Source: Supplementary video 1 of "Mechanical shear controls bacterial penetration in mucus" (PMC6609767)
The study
The authors film bacteria swimming in vitro in cervical mucus collected from dairy heifers in estrus. They compare mucus handled in different ways (gently deposited, squeezed between glass slides, or laid down as a thread) to ask how the state of the gel affects swimming.

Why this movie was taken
It shows Bacillus subtilis in mucus that has not been sheared; the text describes this condition as a drop of mucus inoculated with bacteria and gently deposited. Single grey panel, apparently transmitted light (the paper used bright field for unstained cells), with no fluorescent marker. The strain is not stated for this movie; the paper used 1085 (almost never tumbles) and DS1919 (run-and-tumble). Bright-field movies were taken at 30 fps with a 20x lens or 50 fps with a 60x lens; which applies here is not stated. No clock or scale bar is visible in the frames seen. 350 frames. The main text cites the video numbers slightly differently from the supplement's list.

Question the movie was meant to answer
How do the bacteria move, and in what directions, in mucus that has not been sheared?

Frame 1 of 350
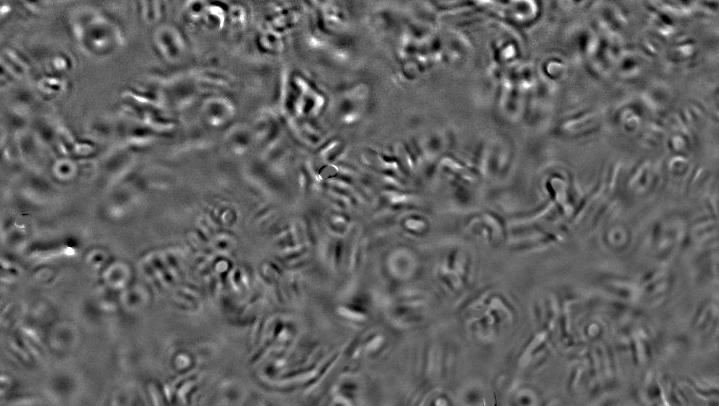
Bacillus subtilis is swimming, or trying to, inside a gel its host would normally use as a barrier. Each cell is a rod a few micrometres long, pushed by flagella that spring from many points on its body and gather into a rotating bundle behind it. In a run-and-tumble strain, motor reversals loosen the bundle and the cell reorients; in strain 1085 this almost never happens, and which strain this is isn't stated. The surrounding mucus is a hydrated network of long mucin glycoproteins, and at estrus bovine cervical mucus lets more sperm through than just before it (PMC11435960). Shear can align mucin fibres, so this gently deposited drop tests how cells travel when no direction has been imposed on the gel.

At the start, the population is dense and spread through the depth of the mucus: a few rods are sharp, while many appear only as fringes or rings, from cells out of focus or probably standing end-on. Neighbouring rods and fringes point in many directions, with only a weak common axis at most, as expected if the gel is not strongly aligned. Some larger, irregular or curved bodies are probably mucus debris or host cells. The unchanging background appears to have been subtracted, so cells that never moved would be missing from view and the share of immobile cells cannot be read. The mucin network itself is not resolved, and one still cannot show which bacteria are swimming.

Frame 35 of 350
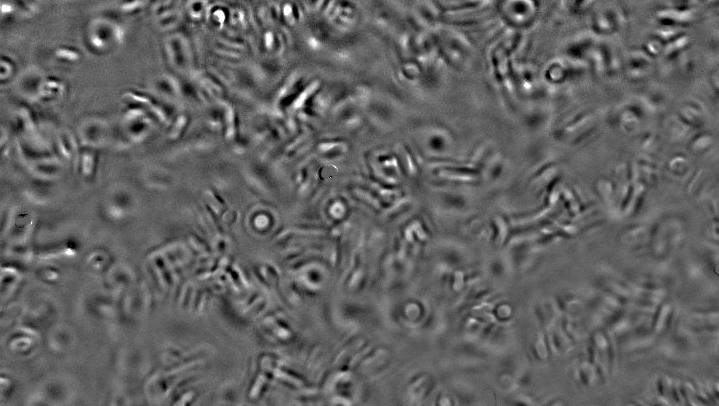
The bacteria already divide into free swimmers and cells that turn on the spot. One upright rod comes in from the top edge and swims steeply down for about nine body lengths between frames 10 and 34. Another, from about frame 20, descends straight through the upper cluster, and a third crosses the lower half rightward and slightly down (frames 4 to 26). At the right, a rod climbs steeply up and rightward from about frame 27. All advance along their own long axes at similar speed, roughly a third of a body length per frame, as expected from intact flagellar bundles in paths open enough for a rod.

Near the centre, one short rod stays within about a body length while its axis swings from near-horizontal to upright and back, and a neighbour tilts, shrinks to a ring and lies flat again, which supports reading some rings as cells seen end-on. Such large swings within a second or so are probably too fast for Brownian rotation in mucus. Rotating flagella are the likelier drive: Helicobacter stuck in a mucin gel also keeps rotating about its anchor (PMC10673263). Tumbling cannot be excluded.

Runners point up as well as down, so bulk flow does not carry them. The gel itself drifts slowly downward, at under a hundredth of their pace.

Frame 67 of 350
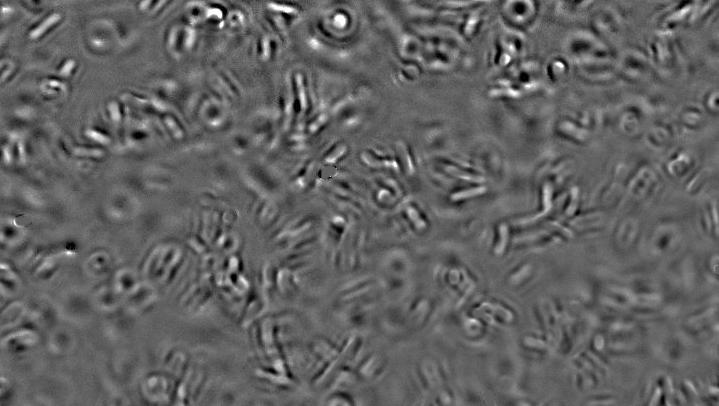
Free running is sustained, and runners cross one another's paths on very different headings. Above the centre, one sharp rod swims right and slightly down along its own long axis, covering about four to five body lengths in the last sixteen or so frames at an even pace. A shorter rod climbs steeply, slightly rightward, from near the centre and covers about six body lengths between frames 51 and 67. The two pass within a body length of each other near frames 57 to 60, and neither visibly changes course. Their headings differ by about 70° at similar speed, so intact bundles meet similar drag along both axes, and the gel has fluid paths or gaps wide enough for a rod.

Near the centre, the short rod still changes tilt without leaving its place, and in nearby clusters rods swing to new angles. Those cells are probably snagged on mucin or stuck to neighbours, so that flagellar force becomes rotation.

The gel's slow downward drift is far too small to carry either runner. Two crossing runs argue against one imposed direction, and their straightness does not identify the strain, since polymer solutions alone suppress tumbling in E. coli (PMC4938119).

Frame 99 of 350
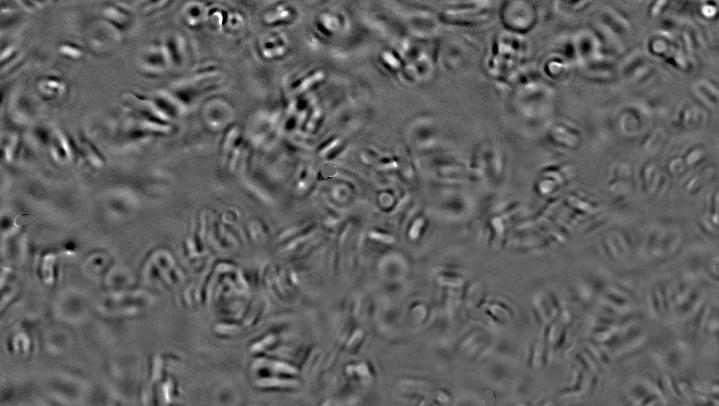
Free swimming continues, and runners take different headings through the gel. From about frame 78, one rod crosses the cell-poor area left of centre, covering roughly eight body lengths in about 20 frames, right and downward. It advances in nearly equal steps along its own axis, with no pause or visible reorientation. A second rod, right of centre, makes a similarly straight run at comparable speed, but right and upward, tilted some 35 to 40° from the first. At upper left, a short rod runs down and leftward between frames 68 and 83, so not all cells share the rightward course. Their steady pace suggests that bundled flagella meet fairly uniform drag, so the mucus along these paths is probably either watery or loosely meshed.

Meanwhile, crowded clusters persist in the same places while their rods change angle, consistent with local trapping or adhesion. A bright, round profile below the first runner appears in only one view, perhaps a cell swimming through the focal plane.

The gel drifts downward only very slowly, so these runs are propelled. They argue against one tightly imposed direction, but are too few to show that headings are random.

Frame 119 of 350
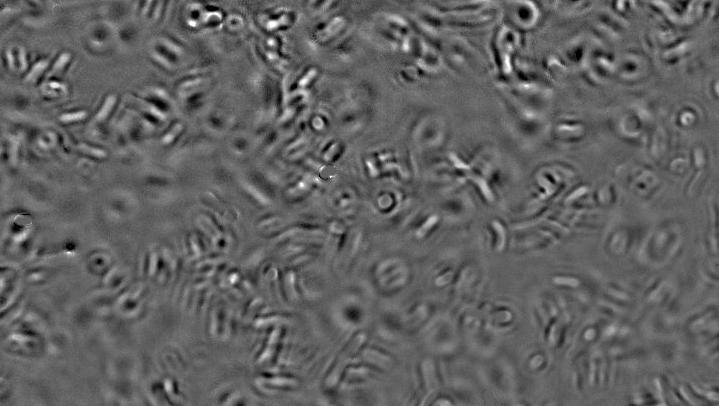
Runs and local trapping continue side by side, and several tracks now show how well runners hold their course and how widely their headings spread. Right of centre, one rod travels obliquely down through a cell-poor region along its own long axis, covering about six body lengths before it overlaps rods near a small cluster. A second rod, starting just below centre, covers about eight body lengths on a flatter path some 40° away from the first. Its heading bends gently while its pace stays nearly constant, so its flagellar bundle probably stayed intact. The bend could come from small differences in mucus drag, a nearby surface or rotational diffusion, and these frames cannot separate them.

Other cells run elsewhere: one leaves the upper cluster and swims down and leftward, and another climbs steeply from beside the bright-ended streak for three to four body lengths (frames 105 to 116). Opposed headings at equal speed rule out flow as the driver.

In the cluster left of centre, a rod swings from oblique to horizontal, then upright and back, without leaving. A neighbour that lay flat for several views gives way to a small ring at the same spot, probably the cell tipped end-on. Such rods are pivoting, perhaps tethered at one end.

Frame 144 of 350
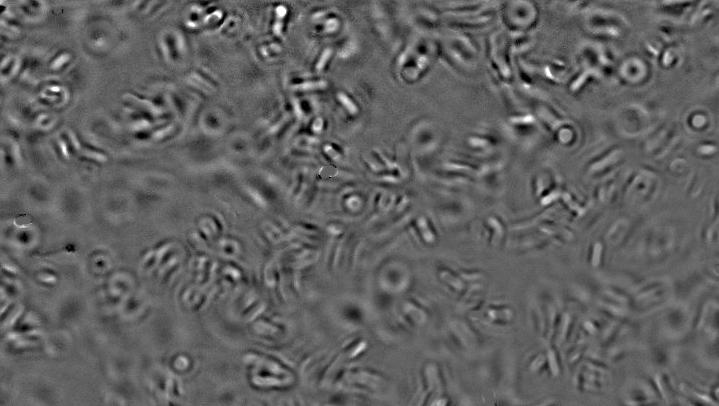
Two cells now swim through the gel almost as a pair, showing that one stretch of mucus can support repeated, equally fast runs. They come into clear view beside the crowded cluster above centre at about frame 131, one ahead of the other. Each then covers roughly five to six body lengths rightward and slightly downward in 13 frames, with similar steps between views. Their headings differ by only about 10°, and the gap between them widens slowly. Equal speeds suggest similar flagellar thrust against similar drag. Their shared course could reflect a common, loosely meshed path, hydrodynamic interaction or chance.

Rods in the cluster they pass keep swinging between upright, oblique and flat, and the short rod near the centre pivots in place as before, so those cells probably remain tethered while still powering their flagella. The gel's slow downward drift is negligible beside the pair's speed. Their heading is not shared by all: at upper left, a rod climbs right and upward for about five body lengths and leaves through the top edge around frame 134.

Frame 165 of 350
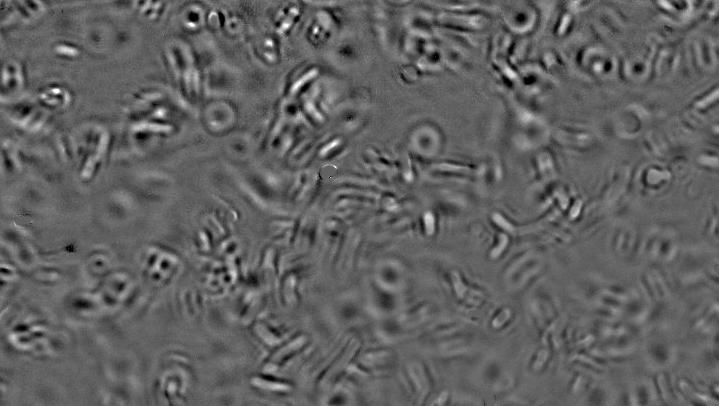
Free cells keep swimming on well-separated courses. Entering at the upper left around frame 151, a sharp upright rod heads almost straight down, drifting slightly left, and covers five to six body lengths by the current frame in fairly even steps. Meanwhile another rod, which had left the upper cluster shortly before, continues down and rightward past the rods near the centre, covering about seven body lengths. The two headings differ by about 60° at similar speed. The earlier pair carries on rightward, toward the right of the field. Comparable pace along such different axes suggests that flagellar thrust meets similar drag, and argues against mucin guiding all cells along one line.

Near the centre, a rod goes from oblique to nearly flat to upright in place, and the cluster above it rearranges without dispersing. One ring beside the new runner's path holds its position, probably a cell held end-on.

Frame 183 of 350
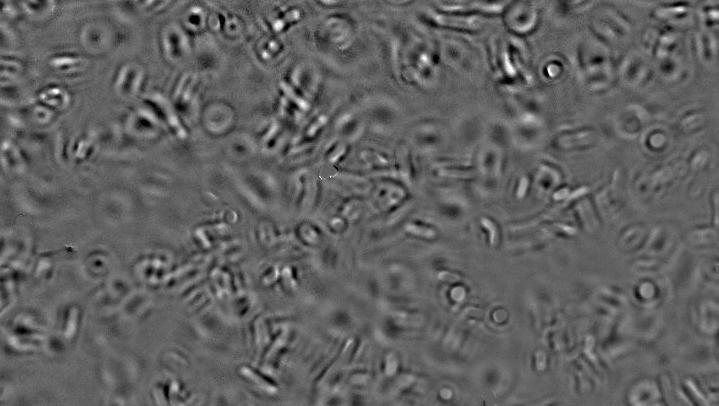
The downward run continues, so a free cell can hold one course through unsheared mucus for a long stretch. The runner from the upper left advances about another six body lengths in mostly even steps, still drifting slightly left, which makes some eleven in about 32 frames. Its bundle has probably stayed intact without a tumble; long runs alone do not identify the strain. At upper right, another rod takes a nearly parallel course at similar speed, although it overlaps a crowded cluster on the way. The two are far apart, so a shared downward heading here is more likely coincidence or a field-wide bias than a common channel.

Held cells stay active. The uppermost rod in the cluster above centre swings from oblique through horizontal to a downward tilt, pauses, then turns oblique, upright and beyond, without leaving. Just below and right of centre, a rod standing upright tips through an almost end-on view near frame 171 and lies nearly flat by frame 180, all in place. That cell is probably attached at one point, with its propulsion turning it through the depth of the gel.

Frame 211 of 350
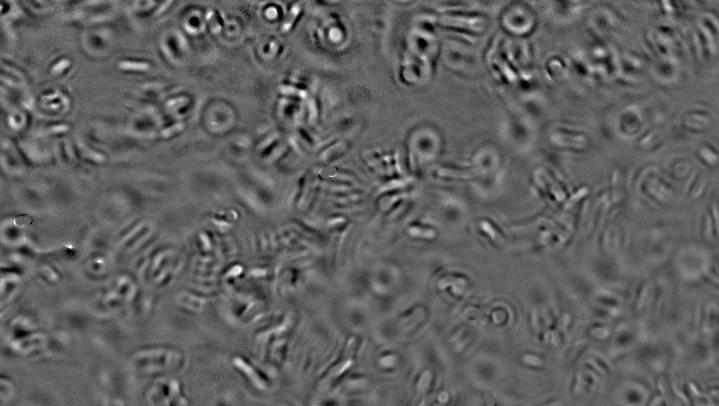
Held cells stay active in this interval, and their traps have lasted throughout the film so far without stopping their motion. The short rod near the centre goes from steeply oblique to flat by frame 192, is flat again near 200, steep around 204 and oblique by 208, all in place. Recurrent swings about one site fit a flexible attachment to mucin or a neighbour, with flagella probably still turning. Rods in the cluster above centre likewise swap between upright, oblique, flat and, near frame 208, almost end-on, and the cluster does not disperse; it shares only the gel's slow downward drift.

Free swimming continues around them. The downward runner covers its last few body lengths and leaves through the lower edge by about frame 191. From the right edge, a small rod runs leftward and down between frames 188 and 206, and right of centre an out-of-focus rod climbs right and upward from about frame 200. At upper left, a rod passes a pivoting cell on a nearly horizontal, rightward course between frames 202 and 211. Free and trapped cells lie very close together there, suggesting that local contacts decide who travels.

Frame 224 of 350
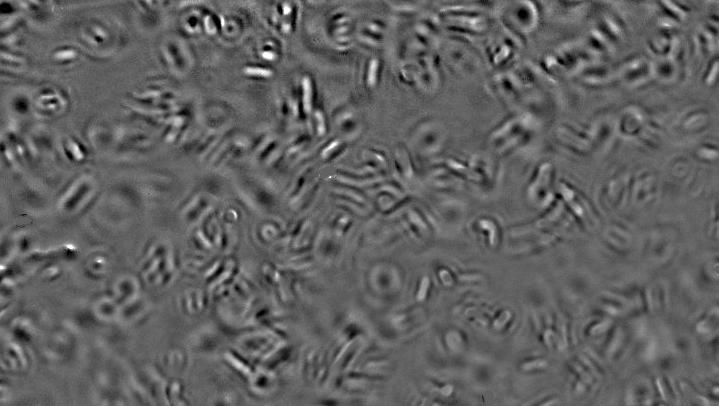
Free cells are climbing and crossing at the same time on the left of the field. In the cell-poor area there, an out-of-focus rod, seen as parallel fringes, climbs obliquely up and rightward along its own axis, covering about four body lengths in 13 frames. A second rod follows a similar course from beside the bright-ended streak, clearest from frame 220.

Over the same interval, the horizontal runner at upper left continues rightward by about four body lengths, at close to the climber's speed. Their headings differ by roughly 45°. Matching speeds suggest similar flagellar thrust and drag in each direction. The two climbers share a course closely enough that a common path is possible, but chance would also explain two cells.

Between these tracks, one rod swings from a right-leaning to a left-leaning tilt in place, and rods above centre turn upright, so trapping persists beside open paths. The streak and its surroundings drift downward only very slowly, opposite to the climbers, so drift cannot be carrying them.

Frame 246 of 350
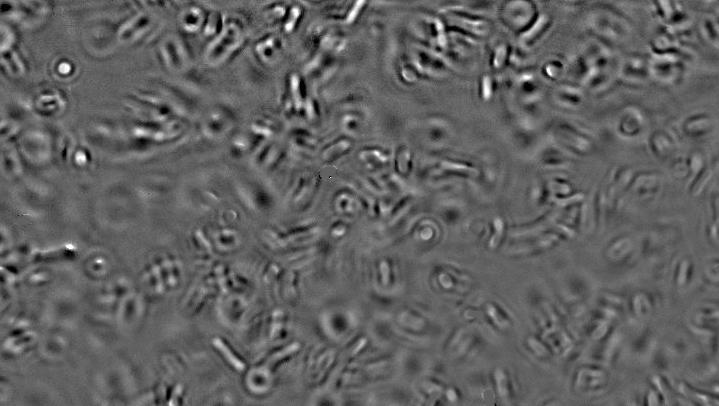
Free cells now swim in nearly opposite directions, side by side and at matching speed, an especially clear sign that neither flow nor the gel imposes one direction of travel. A sharp upright rod starting below and right of centre climbs steeply, slightly rightward, covering about eight body lengths over the interval. Meanwhile another upright rod starts in the gap right of the upper cluster and descends a similar distance, passing through the crowded centre and going out of focus by the end. Both advance in fairly even steps and bend only gently, so their flagellar bundles probably stayed intact. Equal pace up and down fits similar drag either way, although opposed runs along one axis could still share a local alignment. A flat rod passing the upper cluster rightward weakens that idea.

In that cluster, held rods go from upright through flat and oblique back to upright, while the short rod near the centre tips almost end-on and recovers, so trapping remains local and the flagella are probably still active. A third state appears near the bottom edge, left of centre: a long rod creeps up and leftward by about half its length over the interval, far slower than any runner, probably because mucin impedes it.

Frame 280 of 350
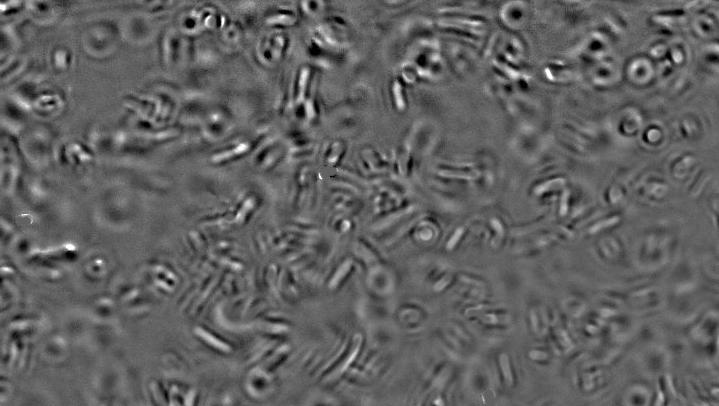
Several free cells run down and leftward, adding to the spread of headings. From frame 257, a rod right of the upper cluster swims obliquely down and left along its long axis, covering five to six body lengths by the current frame in nearly equal steps and passing through the crowded centre. A second takes an almost parallel course from about frame 263. Close to the first runner's start, another descends slightly rightward, diverging by about 45°, while on the left a sharp rod runs right and upward from frame 263. Near the centre, one more climbs steeply and slightly leftward from about frame 270. Their speeds are similar, fitting comparable thrust and drag along several axes rather than one imposed by the gel, though shared local paths remain possible.

Just below and right of the centre, a held cell turns from a ring to an oblique rod, lies nearly flat, then tilts back to a ring. This supports reading some rings as cells end-on, probably pivoting on an attachment. Upper-cluster rods also keep swinging, so trapping persists beside open routes. The slow cell lower left of centre creeps on by another half body length.

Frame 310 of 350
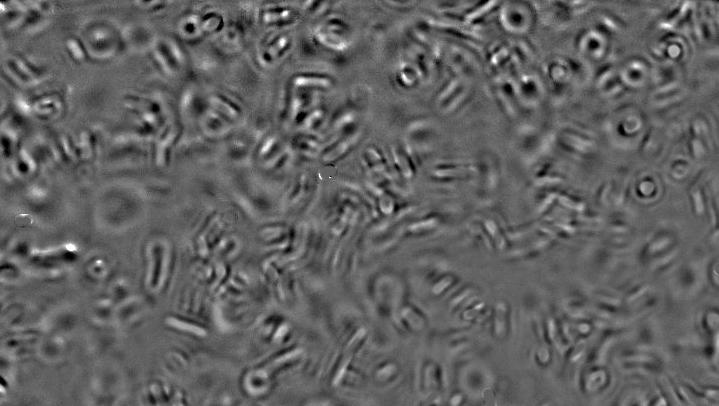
A free cell swims straight past a cluster of held ones, so trapping depends on individual contacts rather than on a zone of impassable gel. The rod that was already running right and upward on the left of the field keeps its heading. It passes the upper cluster around frames 285 to 290 and reaches the top edge by the current frame, covering about eight body lengths in 30 frames in nearly equal steps. Its flagellar bundle probably stayed intact, though it may have passed slightly above or below the cluster.

There, an upright held rod tilts, stands up again, leans the other way and lies flat, so its neighbours still pivot in place.

Lower left of centre, the slow rod continues its intermediate behaviour: it creeps up and leftward by about two-thirds of a body length while turning slightly, about a tenth of the runners' pace. Mucin drag, a yielding attachment or weak propulsion could explain this. The gel around it drifts slowly downward, so the cell is not simply being carried.

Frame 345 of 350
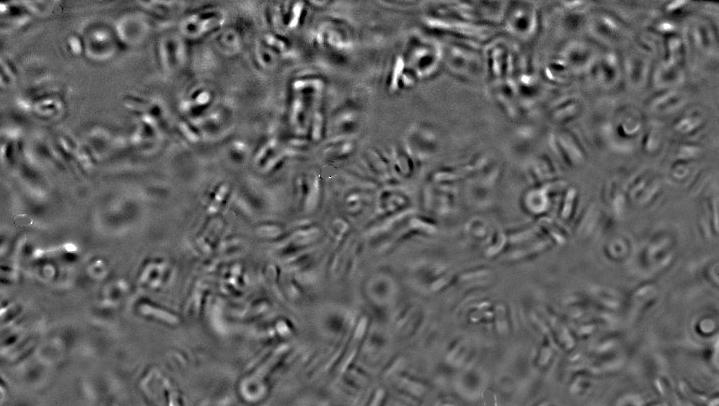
The slow cell lower left of centre is still moving, so impeded swimming persists as a state between running and being held. It creeps another two-thirds or so of a body length up and leftward along its own axis in 35 frames, roughly a tenth of the runners' pace, with little change of angle. It has now covered some two and a half body lengths in about 135 frames. Sustained axial progress suggests weak thrust against yielding mucin. A dead cell carried by the gel is less likely, because the gel around it drifts downward and more than ten times more slowly, but a local pull on one cell cannot be excluded.

In the upper cluster, a rod goes from flat to upright by frame 322, leans right, leans left by 339 and is flat again now, while a neighbour to its left alternates between ring and oblique profile, still in place. A sharp rod enters from the top edge and descends about one and three-quarter body lengths between frames 339 and 345, at the usual running pace. Overall, this unsheared mucus supports straight runs on many headings alongside local trapping, with no single imposed axis evident, although no clear run has gone straight left.

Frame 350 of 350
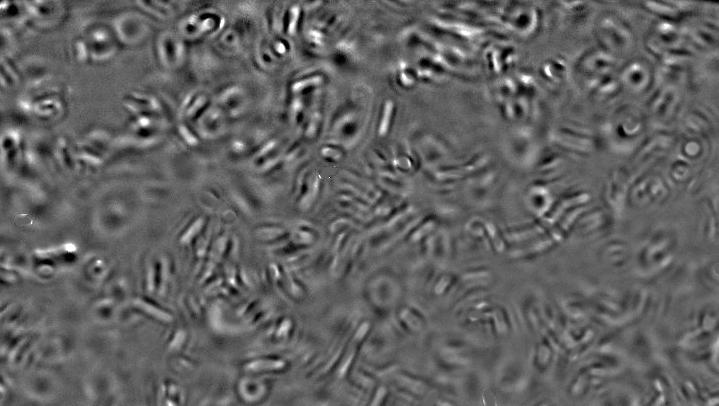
The film closes with running and trapping still side by side. The rod that probably entered from the top edge is now clearly a runner: it leaves the crowded cells right of the upper cluster and descends, slightly leftward, about 1.3 body lengths in five frames. Its even axial steps match the pace of earlier runners, which fits an intact flagellar bundle working against ordinary drag in a loose stretch of mucus.

Near the bottom edge, left of centre, a rod beside a ring swings from oblique to almost flat while its left end stays nearly in place. Pivoting about one end is what a cell tethered at a pole would do, though the mucin or neighbouring cell that would hold it is not resolved. Left of the upper cluster, a bright end-on profile gives way to oblique fringes, probably another held cell tipping. The slow cell advances only slightly.

Cells in this unsheared mucus therefore run straight on many headings, with local contacts probably deciding which are held; neither strain nor true speed can be determined.

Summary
*Bacillus subtilis* swims by gathering rotating flagella into a bundle behind its rod-shaped body. The mucus around it is a hydrated mucin network, not resolved here. From the first frames, a dense population spread through depth held both free runners and cells turning in place. Runners went down, right, and right and upward before frame 35, and upward and rightward runs crossed at about frames 57–60. Down-leftward runs appeared by 68–83. The same mixture lasted to the end, with a long downward run (151–191), closely opposed runs (224–246) and a run past a cluster of held cells (263–310). Runs were straight or gently bent, at about a third of a body length per frame whatever the heading. Held cells kept pivoting throughout, probably tethered to mucin or neighbours with flagella still turning. One cell crept up and leftward at about a tenth of the runners' pace (about 210–345). The gel itself drifted slowly downward, at roughly a hundredth of the runners' speed, so drift explains neither. Motionless cells are probably invisible, because the unchanging background appears to have been subtracted. The movie lasts about 7 or 12 seconds at the stated recording rates.

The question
Largely answered for the free cells in this field. In this unsheared mucus they swim in straight or gently bending runs on widely spread headings, while others pivot in place. No single line was imposed on the population, but headings were not uniform. Of 121 straight runs followed through the movie, 37 went right, 23 right and up, 14 right and down, 30 down, 13 down and left, 4 up, and none straight left or well up and left. The rightward and downward excess was present from start to end. It could come from where the cells entered, from taxis, or from weak local alignment, and one field cannot tell these apart. The count favours straight runs in or near focus, so it cannot give a tumbling rate. The movie has no sheared comparison and no scale, and straightness does not identify the strain, since polymer solutions alone suppress tumbling in *E. coli* (PMC4938119).

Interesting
First, held cells keep swinging between flat, oblique and end-on. This could mean that flexible attachments turn thrust into rotation, as in *Helicobacter* stuck in mucin gel, which rotates about its anchored point (PMC10673263). The pivoting is clear, but tethering is only probable. Labelled flagella and mucin, with non-flagellated and paralysed-motor mutants as controls, would separate powered pivoting, tumbling and passive motion.

Second, one cell creeps along its axis for about two and a half body lengths (about 210–345), against the gel's slow downward drift, so impeded swimming may lie between running and trapping. I am confident of the movement but not of its cause, and it is a single cell. Tracking many cells with a viability dye and beads embedded in the mucus would test this.

Third, runs almost never go left or up and left, although speed hardly varies with heading. I am fairly confident of the asymmetry in this field, but not of its origin. It could reflect a nearby source of cells, an oxygen or nutrient gradient, or residual alignment of mucin. Filming several fields around one drop, with a non-chemotactic strain and with the slide rotated, would separate these.

